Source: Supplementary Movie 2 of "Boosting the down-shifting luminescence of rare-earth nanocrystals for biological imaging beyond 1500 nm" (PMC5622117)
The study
The authors make nanoparticles with an erbium- and cerium-doped NaYbF4 core, an inert NaYF4 shell and a PMH-PEG polymer coating for use in water. Excited at 980 nm, they emit near 1550 nm. The authors test them as an injected contrast agent for blood vessels in mice.

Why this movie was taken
It is the hindlimb part of the in vivo vessel imaging; another movie covers the brain. An isoflurane-anaesthetised male C57Bl/6 mouse, hair removed over the hindlimb, received 200 µl of nanoparticles (28 mg/ml) by tail vein; the camera was started at the same time. Single panel: brightness is luminescence collected at 1500–1700 nm from the nanoparticles, with no second marker. Exposure 20 ms per image, 25.6 frames per second (about 39 ms apart). The printed clock gives seconds, from 1.976 s in the first usable frame to 43.624 s in the last. The stated camera field is 25 × 20 mm; no scale bar is visible in the frames supplied.

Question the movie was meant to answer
Where and when does nanoparticle signal appear in the hindlimb after injection, and how does its distribution change over the recording?

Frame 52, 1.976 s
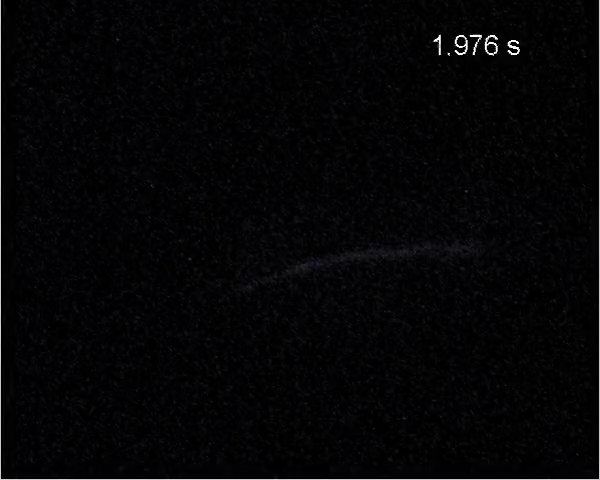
The system is the blood supply of an anaesthetised mouse's hindlimb. The femoral artery and its branches carry blood out from the iliac artery, arterioles and capillaries feed muscle and skin, and veins, often running beside the arteries, drain back to the caudal vena cava. Nanoparticles injected into a tail vein must pass through the right heart, lungs and left heart before the aorta delivers them here. Their PEG coating should keep them largely in the plasma over these seconds, so luminescence reports where labelled blood has arrived, not vessel walls or flow as such. The order of filling can therefore help separate arteries from veins and show how tissue perfusion follows.

By 1.976 s, labelled blood has already reached one large vessel, seen as a faint, gently curved, unbranched line about 10 mm long by the stated field. Such early, isolated filling fits first-pass arterial delivery, so this is probably the femoral artery or its continuation; a vein filled by reflux is less likely but not excluded by one frame. Its ends fade, perhaps because the vessel runs deeper or holds less tracer there. Elsewhere, including the close-up region beyond one end, there is essentially only noise: side branches, veins and capillary beds do not yet carry detectable tracer. One frame cannot give flow direction.

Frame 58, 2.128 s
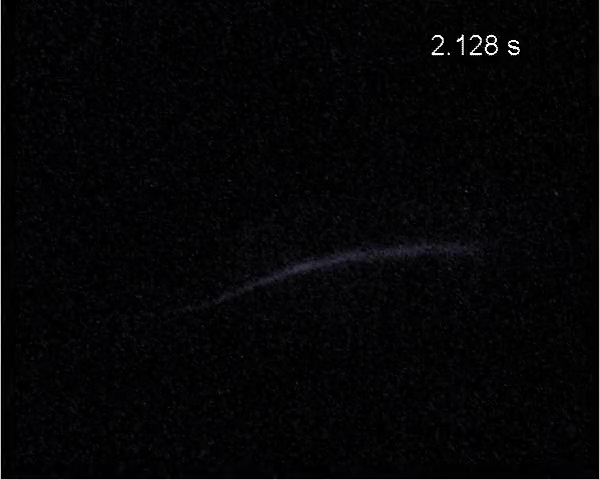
The heart is pushing the leading edge of the labelled bolus further along the same vessel, and the direction of flow now shows. One end of the lit segment stays put while the tapering end lengthens by roughly 2.5–3 mm in 0.15 s, in both steps of the interval. That is an apparent advance of nearly 2 cm/s, though the faint front depends on the detection limit, so this is not a measured blood velocity.

The already filled stretch also brightens, so plasma arriving behind the front carries more nanoparticles, as expected if passage through the heart and lungs has spread the bolus into a gradual rise. Advance toward a narrowing end strengthens the femoral artery reading, with the fixed end probably proximal, where the vessel lies deeper. Of the two faded ends noted earlier, the tapering one was therefore mainly the filling front. No side branch, companion vein or clear tissue blush has appeared.

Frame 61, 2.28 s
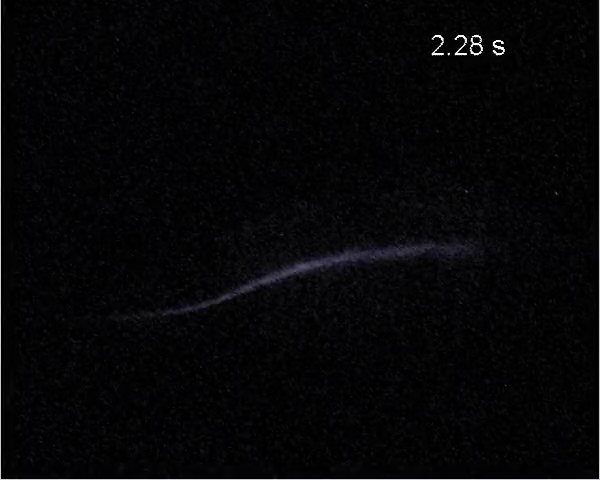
The labelled blood is still travelling outward along the same artery, which now carries detectable nanoparticles for about 16 mm. The filling front gains roughly another 3 mm in 0.15 s, keeping its apparent pace near 2 cm/s. The newly filled stretch curves the other way, giving the vessel a gentle S-shape, while the proximal end stays in place. Because a mouse heart under isoflurane typically beats several times per second, these closely spaced samples cannot show whether the front moves in pulses.

The stretch just behind the front brightens as the concentration there climbs, so the rising part of the bolus is still entering the limb. The distal vessel looks thin and sharp and the proximal part broader and more blurred. That fits arterial tapering plus more light scatter from a deeper proximal segment, though neither is measured here.

No side branch or companion vein is evident. Branches may already hold some tracer below detection, and the faint graininess beside the artery is too weak to call tissue perfusion.

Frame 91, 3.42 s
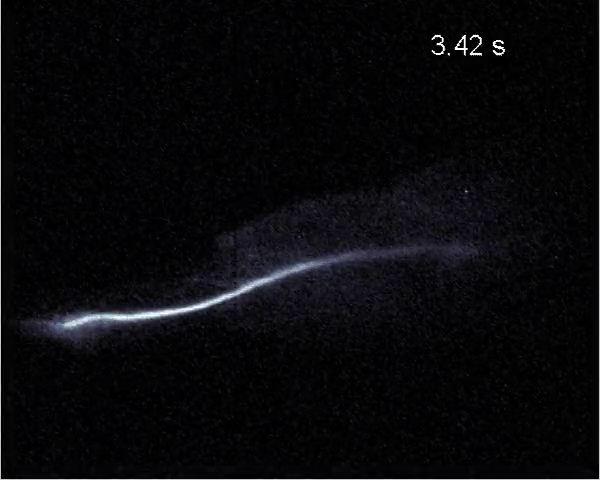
The first-pass bolus is sweeping down the artery, and its tracer is now reaching tissue. The front covers the last few millimetres by about 2.66 s. The sharp vessel ends there, and a diffuse glow grows around its tip, probably where the artery dives deeper or splits into small branches toward the foot.

The concentration peak follows: the distal half keeps brightening to 3.42 s, while the proximal stretch brightens at first, then fades. Depth alone cannot explain that reversal. Less concentrated plasma is probably entering behind the peak, and this proximal-to-distal sequence supports arterial flow.

Beside the proximal half, a faint blush grows with a distinct border, probably thigh muscle and skin receiving labelled blood through arterioles and capillaries. Light scattered from the artery may contribute, but the blush persists as that segment dims. The graininess noted at 2.28 s lies in this region, so it was probably early perfusion. No companion vein is evident.

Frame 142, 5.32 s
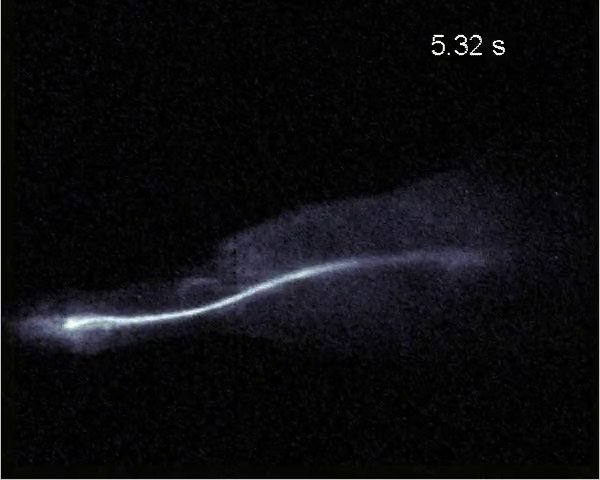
The limb is now filling its tissues while the artery receives tracer unevenly. The first-pass peak is followed by a short arterial dip, deepest at about 4.1-4.3 s near the knee and in the lower leg, and then by renewed brightening that lifts the mid-course and proximal stretches above their 3.42 s level. The proximal fading was therefore not lasting washout. A slightly uneven hand injection or early recirculation could deliver a second pulse; the movie does not say which.

Meanwhile arterioles pass labelled plasma into capillary beds faster than it clears, so the thigh and lower-leg blush strengthens by well over half, more than the artery does. Scattered arterial light alone would not do that. Within seconds PEG-coated particles should still be mostly inside microvessels.

The whole limb also swings at about 4.0-4.3 s, by roughly 0.15 mm in the lower leg and 0.3 mm or more in the thigh, probably a twitch. That movement blurs the trough, but the dip starts before it and recovery continues after it.

Toward the foot, the glow widens, and a faint shoulder forms along one side of the artery near the ankle, rising about 0.4 s after the artery there. It could be a companion vein or an arterial branch. A small arch near the knee, faint by about 3.5 s, gains with the tissue. Because it precedes the swing, movement did not create it, though vessel and skin fold remain possible.

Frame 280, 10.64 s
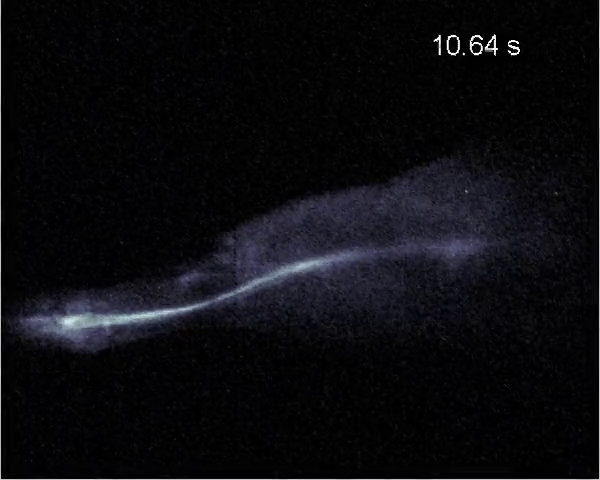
The artery passes a second, broader tracer maximum at about 6.7 s and then dims, while the tissue it supplies keeps its label. The fall is fastest near the knee and mild in the mid-course. The thigh and lower-leg blush still rises until about 8 s and then levels off, as expected once microvessels are filled and arterial plasma falls toward a mixed, recirculating concentration. Leakage from the capillaries cannot be excluded by this signal.

Near the ankle the single line becomes two partly merged strands about 0.17 mm apart, over 1-2 mm of the limb. The original arterial strand loses much of its brightness, whereas the strand beside it changes less, so by 10.64 s the newer strand is the brighter. Later filling and slower clearance fit a companion vein taking up returning blood. The saphenous artery is known to divide into cranial and caudal branches in the mouse leg [PMC3875518], so a slowly cleared arterial branch remains possible, and no flow direction is visible in the strand.

At 9.4-9.6 s the limb swings back to about its position before the 4.0-4.3 s shift, by 0.3-0.4 mm in the thigh. The artery had already been dimming for more than 2 s in a steady pose, so movement is not the main cause. The knee arch deforms with the swing, leaving vessel versus skin fold unsettled.

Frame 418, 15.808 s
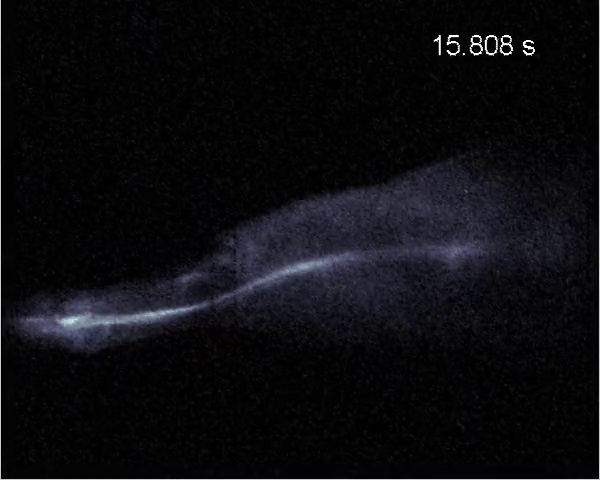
The artery keeps losing tracer unevenly while the tissue holds a near-steady level. The line fades most near the knee, by roughly 45% above its surroundings, and about half as much in the lower leg and proximal thigh. The mid-course fades slightly and the bright proximal patch not at all. A fall in plasma concentration should dim one vessel everywhere, so the sparing of some stretches suggests that they hold another source, such as a vein running beside the artery, or that the knee stretch lies deeper.

Near the ankle, the strand beside the artery now clearly outshines the original line, extending the pattern seen at 10.64 s. Returning blood in a vein is the simplest reading, although no front moves toward the thigh. The thigh and lower-leg blush barely changes, consistent with mixed plasma supplying filled microvessels about as fast as veins drain them.

On the body side, the very faint diffuse glow past the visible vessel goes on rising slowly, probably from deeper groin or lower trunk tissue whose scattered light only now becomes obvious. A short spur persists at the proximal patch, perhaps a branch point or shallower bend. The knee arch persists without a filling sequence that would identify it.

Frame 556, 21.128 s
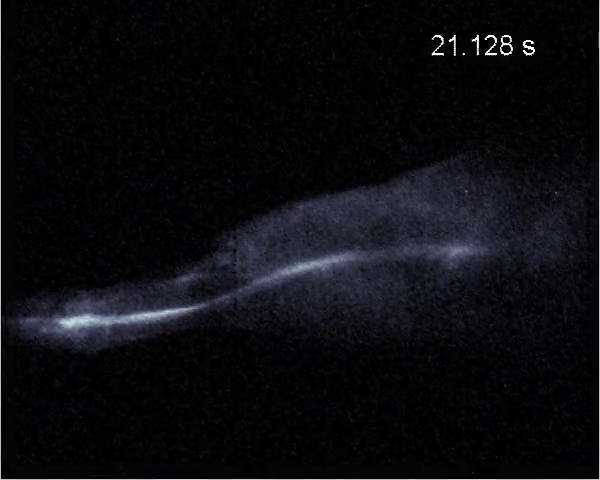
The limb's tissue perfusion is nearly steady, but its large vessels are not changing together. The artery near the knee fades a little further and reaches its low point, whereas from about 17-18 s the lower-leg line and foot-ward glow brighten by some 15-20%, and the proximal patch also gains. The mid-course and the thigh and lower-leg blush change little.

Even at equal plasma concentration, a large vessel should outshine muscle, where blood fills only a small fraction of the volume, so lasting contrast between line and blush needs no new arterial pulse. The distal gain without a gain at the knee is harder to explain by arterial supply alone. Blood collecting in the vessel beside the artery near the ankle could add signal there, and the line remains broad in the lower leg, but no front shows which way that blood moves.

The limb hardly moves in this interval, so altered depth or focus is an unlikely cause. The knee arch keeps its flattened form, which neither supports nor excludes a vessel. The body-side glow becomes slightly stronger, consistent with slow filling of deeper groin or trunk tissue. Leakage remains untestable here.

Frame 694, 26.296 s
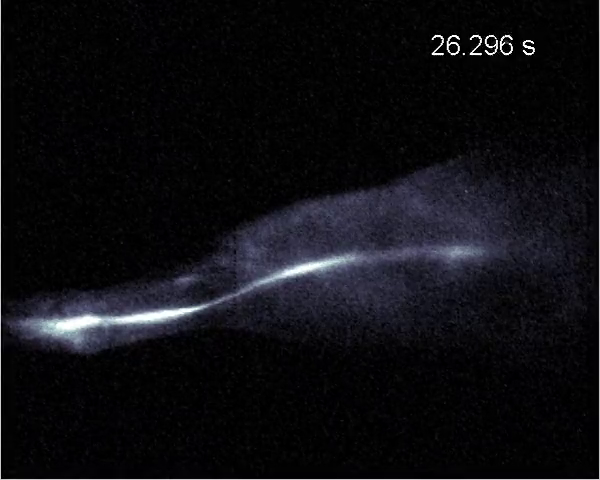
A second large rise in tracer now spreads through the limb's main vascular line, beginning at about 21-22 s and mostly complete by 25 s. Above their surroundings, the knee and mid-course stretches gain roughly 85% and the proximal thigh stretch about 70%. The lower leg and foot reach the display limit, so they cannot be said to gain more than the rest. The blush follows with a smaller rise of 20-30%, stronger in dim ankle tissue, while the proximal patch gains about 20%.

The line near the knee becomes narrow again, like the artery during the first pass. That fits more tracer in an existing vessel better than dilation. Late tracer from the tail vein is a plausible source. Yet this wave lacks the first pass's order: the lower leg and mid-course rise about a second before the knee and proximal thigh, and no front is visible. Blood returning in a vein beside the artery could contribute, although the mid-course rising ahead of the knee is not a clean return sequence either.

The limb scarcely moves during the rise, so movement is an unlikely cause. The body-side glow stays nearly level, which argues against a simple rise in illumination over the whole field.

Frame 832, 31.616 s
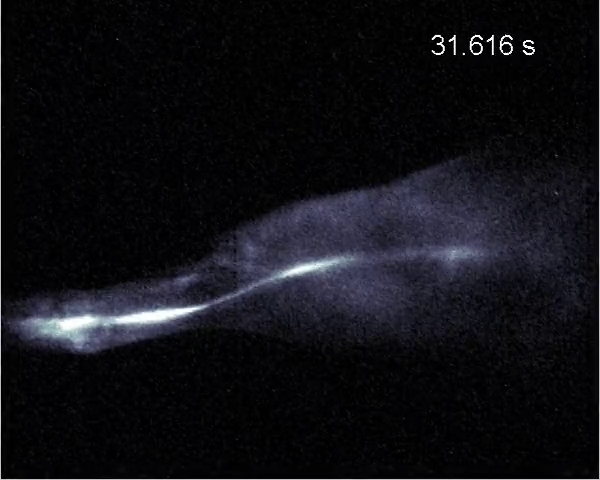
Labelled blood is now gaining in the limb's tissue while the upstream vessel gives some back. The thigh blush strengthens by about 15-30% up to the skin edge and looks more uneven, with a brighter area beside the mid-artery and a faint oblique band toward the upper thigh edge. Dim tissue near the ankle gains a similar share, and the body-side tissue also brightens slightly. Meanwhile the mid-course falls by about 15% above its surroundings and the stretch between it and the proximal patch by about a third, so the second tracer rise has passed its peak in these parts of the line.

Tissue rising as the large vessel falls fits slow mixing of tracer into microvessels after a second delivery; a modest rise in microvascular blood volume, perhaps from mild 980 nm warming, is also possible. Small deep vessels or veins may add the unevenness, but none is resolved there, and leakage remains possible.

The distal line sits at the display limit, so it cannot show whether its core is steady. Its flanks widen and the ankle tissue around it brightens, so accumulation toward the foot is probably continuing. No returning venous front has appeared.

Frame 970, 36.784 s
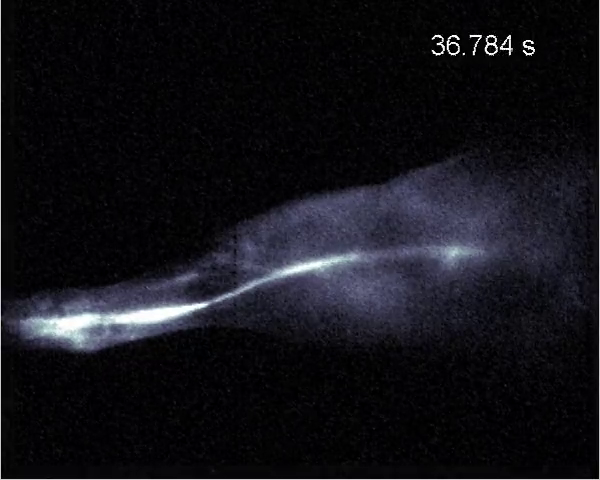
A third rise in tracer is building through most of the limb. The mid-course and proximal line first dip until about 33 s, then recover. By 36.784 s the line near the knee and in the proximal thigh stands roughly half again as bright above its surroundings as at 31.616 s. The proximal patch with its spur gains about a quarter, as does the lower part of the thigh blush; the upper blush and the glow toward the trunk gain less. The distal line is at the display limit, but it broadens further and the ankle tissue around it still brightens. No front travels in either direction.

Because vessel and tissue rise together, a shared cause is likely, and tracer still entering from the tail vein or mixing into the circulating plasma is the simplest. The line near the knee gets brighter without widening, which gives no support to dilation there. In mice, plantar skin blood flow stayed stable during half an hour of isoflurane [PMC3878498], so anaesthetic dilation developing within seconds is also a weak explanation. A change in excitation could mimic part of this shared gain, and leakage remains untestable.

Blood collecting in the vessel beside the artery near the ankle could still add to the distal gain. The persistent spur makes a branch point somewhat more plausible, though its flow direction is unknown.

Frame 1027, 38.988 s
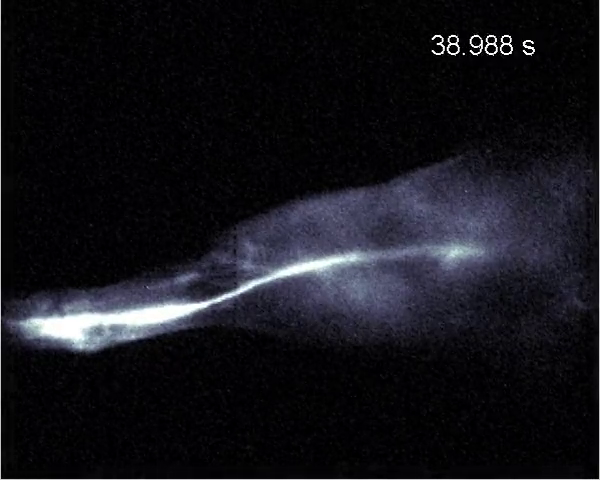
The third tracer rise is now at its steepest, in the upstream vessel as well as toward the foot. Over about 2 s the line near the knee gains roughly half above its surroundings and the proximal thigh stretch about a third. The mid-course climbs to the display limit. The blush gains about 10-20%, the proximal patch about 10%, and the glow toward the trunk also strengthens. No travelling front is seen.

The distal line and foot-ward glow widen until they merge into one nearly continuous band, and unsaturated ankle tissue brightens by about 30%. Because the band's core was already at the display limit, it cannot be compared with the knee or thigh, and its width is exaggerated. The foot is therefore not shown to collect tracer faster than the vessel feeding it.

The knee line brightens without becoming wider. That fits plasma carrying more nanoparticles through the same vessel, and the rise in the thigh vessel, tissue and foot together still favours a shared supply, such as late tracer from the tail vein. Unequal gains could come from differences in depth and blood fraction, with local pooling or venous filling in the foot added on top. The limb outline barely shifts, making movement an unlikely cause.

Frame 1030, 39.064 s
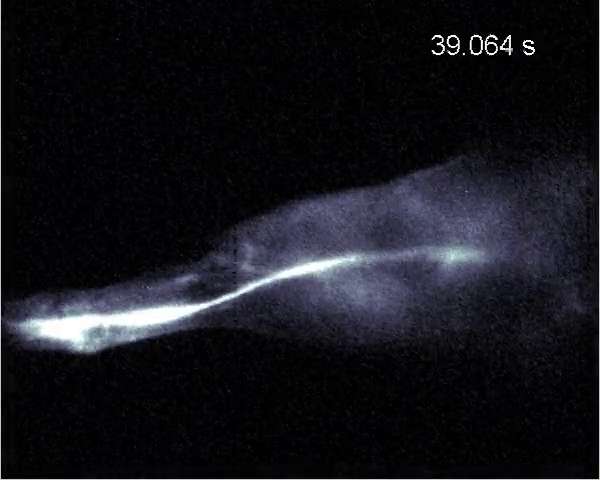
The limb's blood distribution did not measurably change over this 0.08 s. The lower-leg and foot band, the mid-course vessel and the thigh blush keep essentially the same brightness, as expected for a build-up that has taken seconds, and no new front, branch or separate vein appears. The interval is too short to show whether the rise is continuing.

What does change is small and mechanical: the upper thigh and its proximal vessel patch shift by roughly 0.1 mm, while the knee and lower leg move about half as far. Movement greatest near the trunk would fit a breath or a slight twitch passed into the thigh, though two moments cannot identify the cause. The patch and its short spur look a little softer, probably from this motion rather than loss of tracer. Such a small, abrupt shift does not explain the preceding brightening, which built up over seconds in vessel and tissue, so a change in tracer or blood volume remains the better explanation.

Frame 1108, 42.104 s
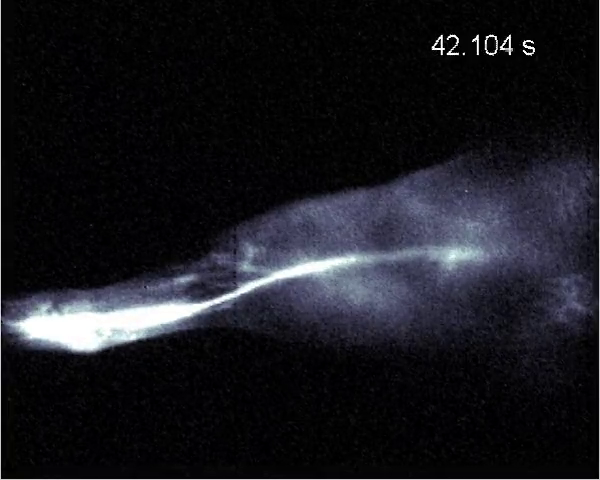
Labelled blood keeps accumulating in the lower leg and foot, and tissue elsewhere gains more slowly, so the rise left open at 39.064 s is continuing. The bright band widens steadily, with no travelling front, and spreads into the previously dimmer tissue beside the bulge, probably ankle or heel. The band's core and the mid-course are at or near the display limit and the line near the knee soon follows, so their steadiness says nothing about tracer content. The filling of the dimmer ankle tissue and the gain of about 20% in lower-leg tissue beside the band are real changes.

The proximal thigh line is below that limit and gains only about 10%, and the thigh blush similarly. Supply is therefore rising less steeply than before, while the ankle goes on filling. That leaves room for local retention, such as pooling with slow outflow, venous filling, dilation or some leakage, none of which this signal can separate.

The foot is not the only place still gaining. Body-side tissue brightens by roughly a third or more, and a small branched-looking patch there, already faintly detectable before 39 s, becomes distinct between about 40 and 41.6 s. It could be late-filling superficial groin or trunk vessels, or skin folds seen more clearly as the tissue around them brightens.

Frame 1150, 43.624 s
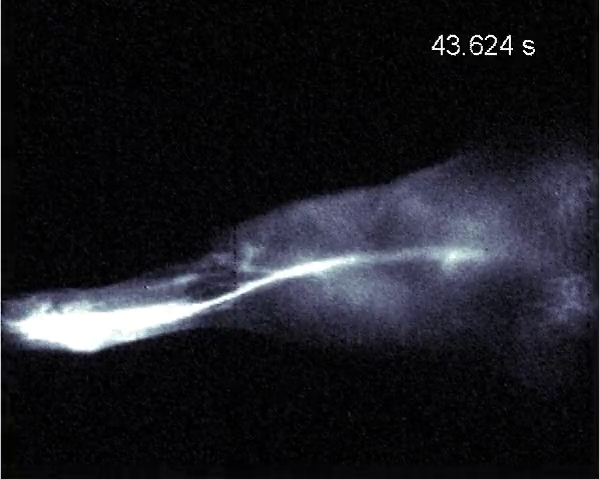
The foot and lower leg finish filling while the unsaturated proximal artery and the thigh blush have nearly levelled off. The last dimmer tissue inside the distal band, near the probable ankle or heel, fills gradually until the band is almost uniform, and lower-leg tissue beside it gains a little more. Its core, the mid-course and the line near the knee are all at or close to the display limit, so the true gains there are unknown. The steady proximal stretch and blush make a further strong rise in arterial tracer less likely. They leave local pooling, venous filling, dilation or leakage as possible causes of the last distal gain.

On the body side, the patch keeps the same branched layout as it brightens, and the glow over the neighbouring trunk or groin also strengthens. A layout that stays fixed while the signal rises is what filling vessels should show, and it weakens movement or folding skin as the cause, although a fixed skin crease lit from beneath is not excluded. The thigh itself stays nearly still. Tracer is therefore accumulating in at least one region besides the foot.

By the end, early arterial delivery and tissue filling are well supported. A second strand near the ankle was partly resolved earlier, but its flow direction was never seen, so venous return remains inferred.

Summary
The heart pumps labelled plasma down the hindlimb's main artery, arterioles spread it into muscle and skin, and veins should return it. The vessel first emerges from noise at about 1.7 s and is a stretch of about 10 mm at 1.976 s. Its front then advances toward the foot at nearly 2 cm/s (the authors' supplementary legend gives 17.67 mm/s), reaching the distal end by about 2.66 s. This is probably the femoral artery and its saphenous continuation; the mouse saphenous artery descends on the medial surface of the leg [PMC3875518]. The concentration peak passes the proximal stretch before the distal one by 3.42 s. Arterial tracer dips at about 4.2 s, peaks again near 6.7 s and then falls, most near the knee. Thigh and lower-leg tissue fills as a diffuse blush that nearly levels off by 8-10 s. Near the ankle a second strand, 0.17 mm from the artery, fills later and outlasts it.

Two further rises follow, at about 21-25 s and 34-40 s, in vessel and tissue together. At the end the foot, the lower leg and the body-side tissue are still gaining, while the proximal artery and thigh blush have nearly levelled off.

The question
The movie answers much of it. It shows where signal first appears and how it spreads: a single artery (about 1.7-2.6 s), a proximal-to-distal concentration peak (by 3.5 s), then tissue blush (to about 8-10 s). It also shows that delivery is not a single pulse: arterial signal rises again near 6.7, 25 and 40 s. The causes are not shown. The companion brain movie, a separate recording, also brightens steadily over its last 30 s, so part of the late gain is probably general, such as tracer still entering or mixing. The late rises have no visible front, unlike the first pass. A vein is suggested by the late strand near the ankle, but its flow direction is not seen and it could be an arterial branch. Microvascular filling cannot be separated from leakage. From about 25 s the lower leg and foot, and by 39-40 s the mid-course and knee, reach the display limit, which hides the size of the late gains and prevents comparison with the foot.

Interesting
First, the strand beside the artery near the ankle rises about 0.4 s after it and stays bright as the artery fades. I am fairly confident that it is a second vessel, less that it is a vein. Recording at higher magnification and frame rate, or Doppler ultrasound, would show its flow direction.

Second, vessel and tissue brighten again twice, and the line near the knee does so without widening. More tracer in the plasma, probably from late delivery out of the tail vein, explains this better than dilation. I am confident of the rises, not of their source. Filming the injected tail, metering the injection with a pump and sampling blood would test it. An unsaturated display of the raw data would show whether the foot truly gains more than the thigh.

Third, the artery near the knee fades by far the most between 8 and 21 s while the lower-leg line and mid-course fade much less. One vessel carrying one plasma should dim evenly, so the brighter stretches probably include a vein or lie nearer the skin. I am confident of the pattern; depth-resolved ultrasound or micro-CT angiography could find the second vessel.

